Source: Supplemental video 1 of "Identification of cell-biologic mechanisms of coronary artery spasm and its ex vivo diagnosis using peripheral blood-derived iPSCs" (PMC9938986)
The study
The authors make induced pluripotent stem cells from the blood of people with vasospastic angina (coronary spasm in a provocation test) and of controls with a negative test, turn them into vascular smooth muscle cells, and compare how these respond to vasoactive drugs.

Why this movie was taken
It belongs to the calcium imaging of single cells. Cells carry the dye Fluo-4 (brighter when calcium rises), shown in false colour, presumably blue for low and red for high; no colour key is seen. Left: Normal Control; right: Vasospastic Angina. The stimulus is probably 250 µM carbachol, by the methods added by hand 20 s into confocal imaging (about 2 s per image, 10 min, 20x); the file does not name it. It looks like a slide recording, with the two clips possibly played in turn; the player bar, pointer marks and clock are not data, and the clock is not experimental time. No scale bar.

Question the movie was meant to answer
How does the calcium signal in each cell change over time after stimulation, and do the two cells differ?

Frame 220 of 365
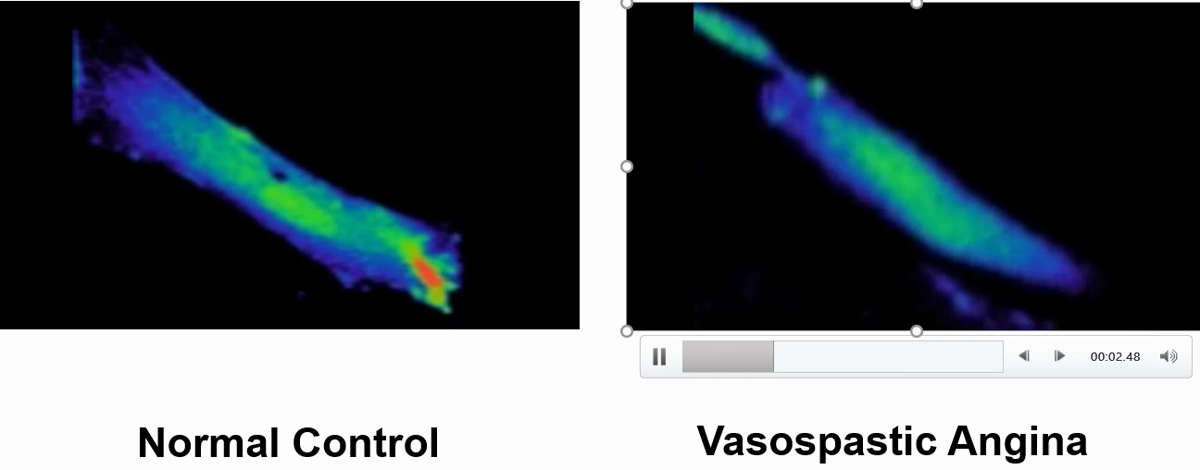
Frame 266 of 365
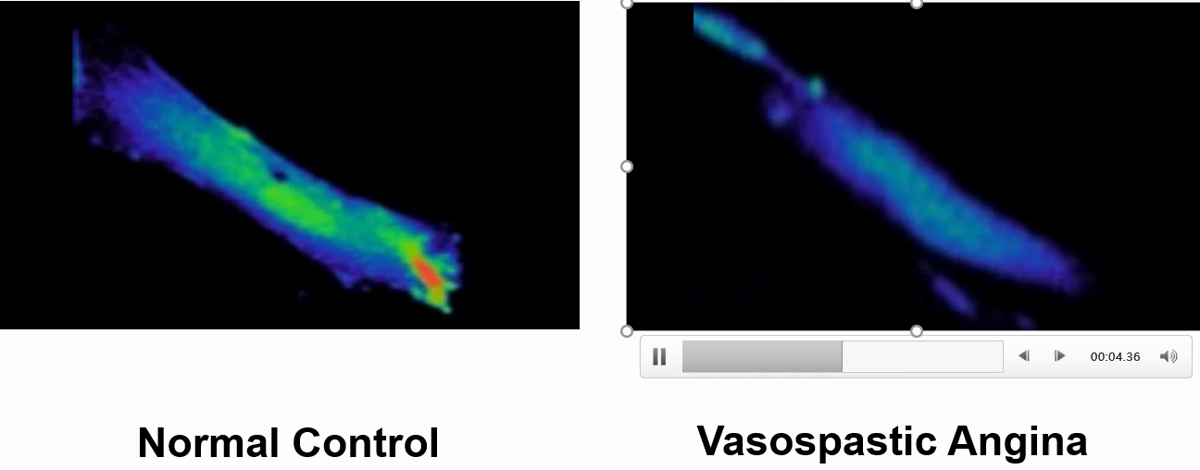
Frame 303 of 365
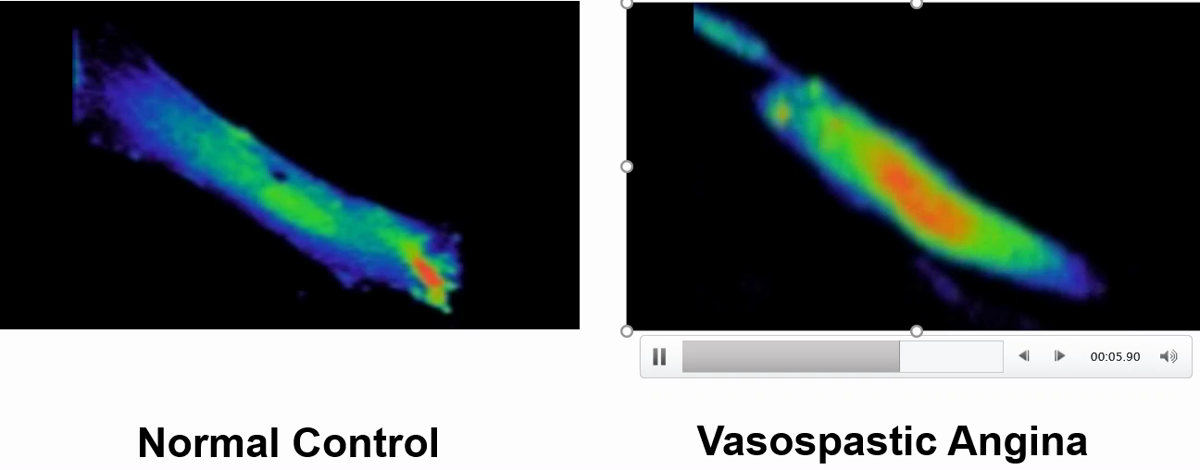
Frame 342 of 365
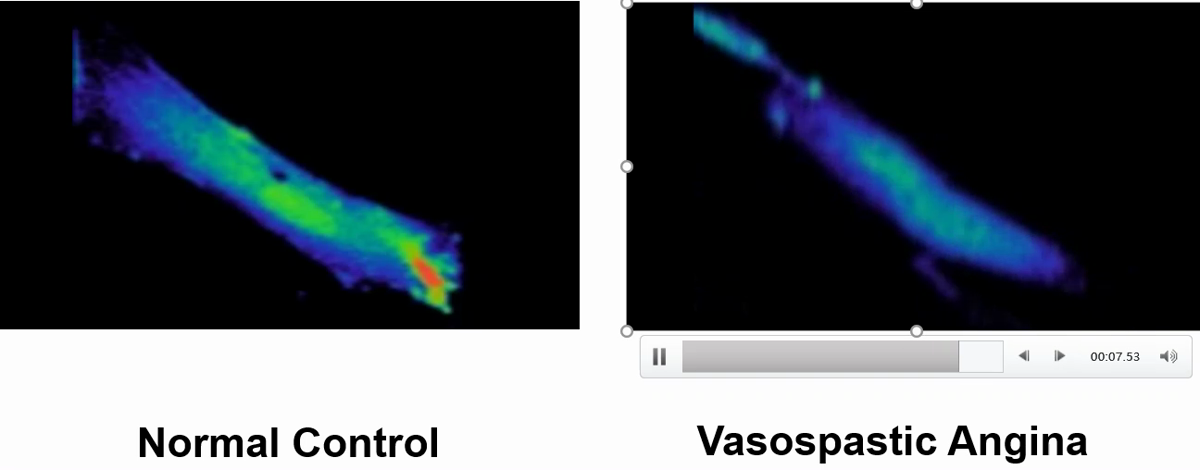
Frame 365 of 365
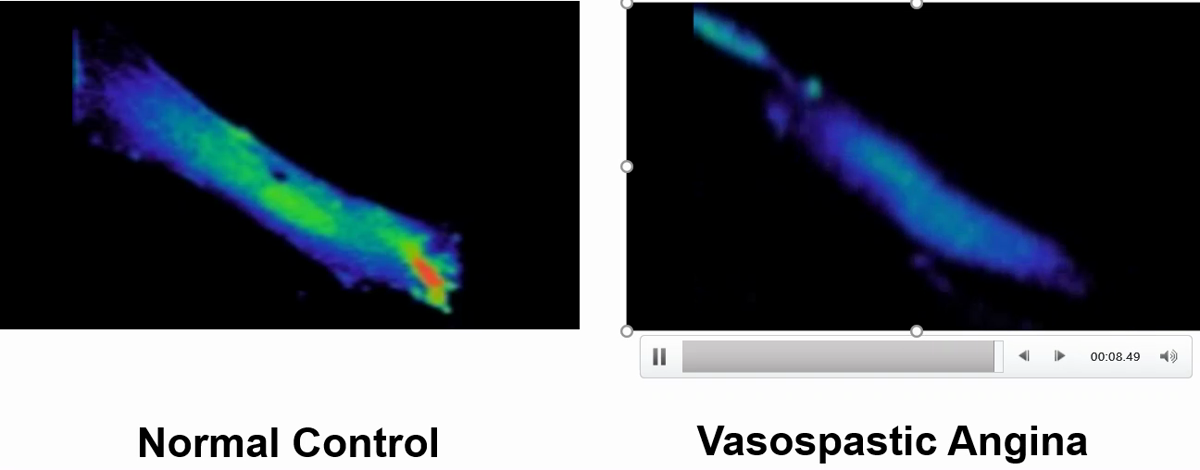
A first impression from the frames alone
A second calcium transient confined to one cell, with a ramped start unlike the first. Seen: after settling near its starting brightness (266), the spindle's mid-body creeps up (281, 292), climbs to near the top of the scale (302-303), then falls (313-342). Its two neighbours barely change. The first rise took one or two images; this one is a slow ramp, smaller, and followed by a symmetric-looking decline. Known: repeated release needs a refilled store and recovered IP3 receptors, and store-operated or voltage-gated entry can supply a slow ramp. Inference: the two events may have different sources, the first mainly store release and the second mainly entry or a slow pacemaker-like depolarisation. The silent neighbours argue against a second drug addition or a field-wide focus change. If the methods' addition at 20 s matches the first rise near 0.5 s on the player, the two peaks would be minutes apart, slow for ordinary IP3 oscillations. That timing is a guess.

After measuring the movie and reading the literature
Second calcium pulse, already the paper's main finding
One of four cells or cell parts in view fires a second, smaller calcium pulse after the drug. It begins as a slow creep in part of the cell and reaches the far end last; the paper already reports and plots such second pulses.

The tests that would settle the cause are absent: calcium-free bath, channel blockers and atropine applied to the second pulse alone, in many cells. They cannot be run on a slide recording. What follows rests on one cell and one event.

The second pulse is real. One of four objects in the angina panel shows it. The spindle rests at 0.34 on a 0-1 colour scale, reaches 0.79 at frame 304 and returns to 0.33. The end neighbour stays within its own wander, the cell below keeps fading, and the large cell shows nothing, though it lies below the display floor. Quiet neighbours, steady updates and a nearly constant area before the rise argue against a second addition, focus jump or splice.

Its shape is not a single ramp. The upper and middle body creep upward for about 25 frames, then the signal breaks upward and the lower tip follows about five frames later. Parts with equal resting brightness differ: the foot is 0.046 in the upper half and 0.013 in the lower. A local build-up followed by spread is the usual form of regenerative release (established knowledge).

The first reader's split, store release first and entry second, is not supported. The first response also has a small precursor and also reaches the lower end last. It is faster, but clipping and skipped images prevent a fair comparison of slopes. A shared start region is only suggestive: the upper half also decays and fades more, and the match between the two maps weakens to r=0.43 after correction. The simplest reading is one slow drug-driven oscillation limited by store refilling; entry may feed the build-up and remains possible.

The paper already owns the main point. It reports second or third peaks only in angina cells and proposes them as a diagnostic sign. Fig. 2A plots such a cell, with a smaller second peak near 250 s; Fig. 6 repeats the trace. Depending on how player time is converted, the movie's second rise falls near 220-240 s or near 380 s, so identity with that cell is open. Fig. 3I shows a slow, rounded second peak after SERCA2a overexpression, and knockdown leaves one small peak.

A caution: the control clip ends at 4.4 player seconds and the second rise begins near 5.5. If both play at one rate, this control could not have shown it. The paper's figures run to 600 s and avoid this limit.

Local starts and independent neighbours are known in vascular muscle (PMC3567057). Supplemental Figs 4 and 5 could not be viewed. Little is left as new.

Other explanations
1. Second event mainly store-operated or voltage-gated entry, or slow depolarisation (first reader). About 20%. For: slow foot; vasopressin oscillations in A7r5 cells need L-/T-type channels, and Kv7 block causes slow depolarisation before spikes (PMC7695684); verapamil and diltiazem lower the summed peak value (Fig. 5). Against: foot weaker in the lower end and a lag of several frames, where a membrane-wide depolarisation should raise this short cell together. Uneven channels or a more responsive upper half could mimic this, so it is not excluded.

2. Entry as trigger, release as upstroke. Compatible with the best explanation; inseparable here.

3. Spontaneous activity unrelated to the drug. About 8%; no long unstimulated record.

4. Second addition, focus or shape change. About 4%. Against: neighbours flat; thresholded area nearly constant before the rise (19,965 to 21,174 px, frames 260-292); signal returns to baseline.

5. Splice, loop or compression artefact. About 3%. Against: steady updates and progress bar.

Separately, clipping and skipped images make the size of the slope difference unmeasurable, although the first rise is clearly faster per displayed update.

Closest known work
Nearest: PMC9938986 (source, opened). Same assay, second peak reported and its time course plotted. Left as new: only where in the cell it starts and that neighbours are silent, in 1 cell.

PMC3567057 (opened): vascular smooth muscle; regenerative IP3-receptor release waves from local start points, with a local luminal rise just before; cites asynchronous waves in neighbouring cells. Same: local start, spread, independence of cells. Differs: endothelin, rat cells, store-lumen sensor, calcium-free bath. This leaves little of the local start as new in kind.

PMC7695684 (opened): channel-dependent oscillations in A7r5 cells after vasopressin or Kv7 block. Supports rival 1.

PMC3723852 (opened): airway muscle model where store-operated entry can sustain oscillations; notes cultured airway cells rarely oscillate.

PMC10641176 (opened): T cells; without outside calcium, oscillations stop after 1-3 cycles.

PMC8419454 (opened): blood-derived smooth muscle cells; no match for oscillation or second peak.

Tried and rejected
Single slow ramp: rejected; a foot and a break.
Two different sources: not supported, not excluded.
Fixed shared start region, stated firmly in the first draft: narrowed after a check (decay and fade show a similar regional bias; partial r 0.43).
Colour-scale artefact as cause of the foot: raw RGB and brightness-matched tiles still differ.
Light spill as cause of the first precursor: unlikely, the lower end lies beside the brightest neighbour and shows less.
Control half as a negative: rejected, its clip is half as long on the player.
Video 2 as a repeat: only whole-panel brightness measured.
Supplementary stills: could not be opened.
Nine searches, titles and abstracts only, gave no paper on this foot in patient-derived cells.

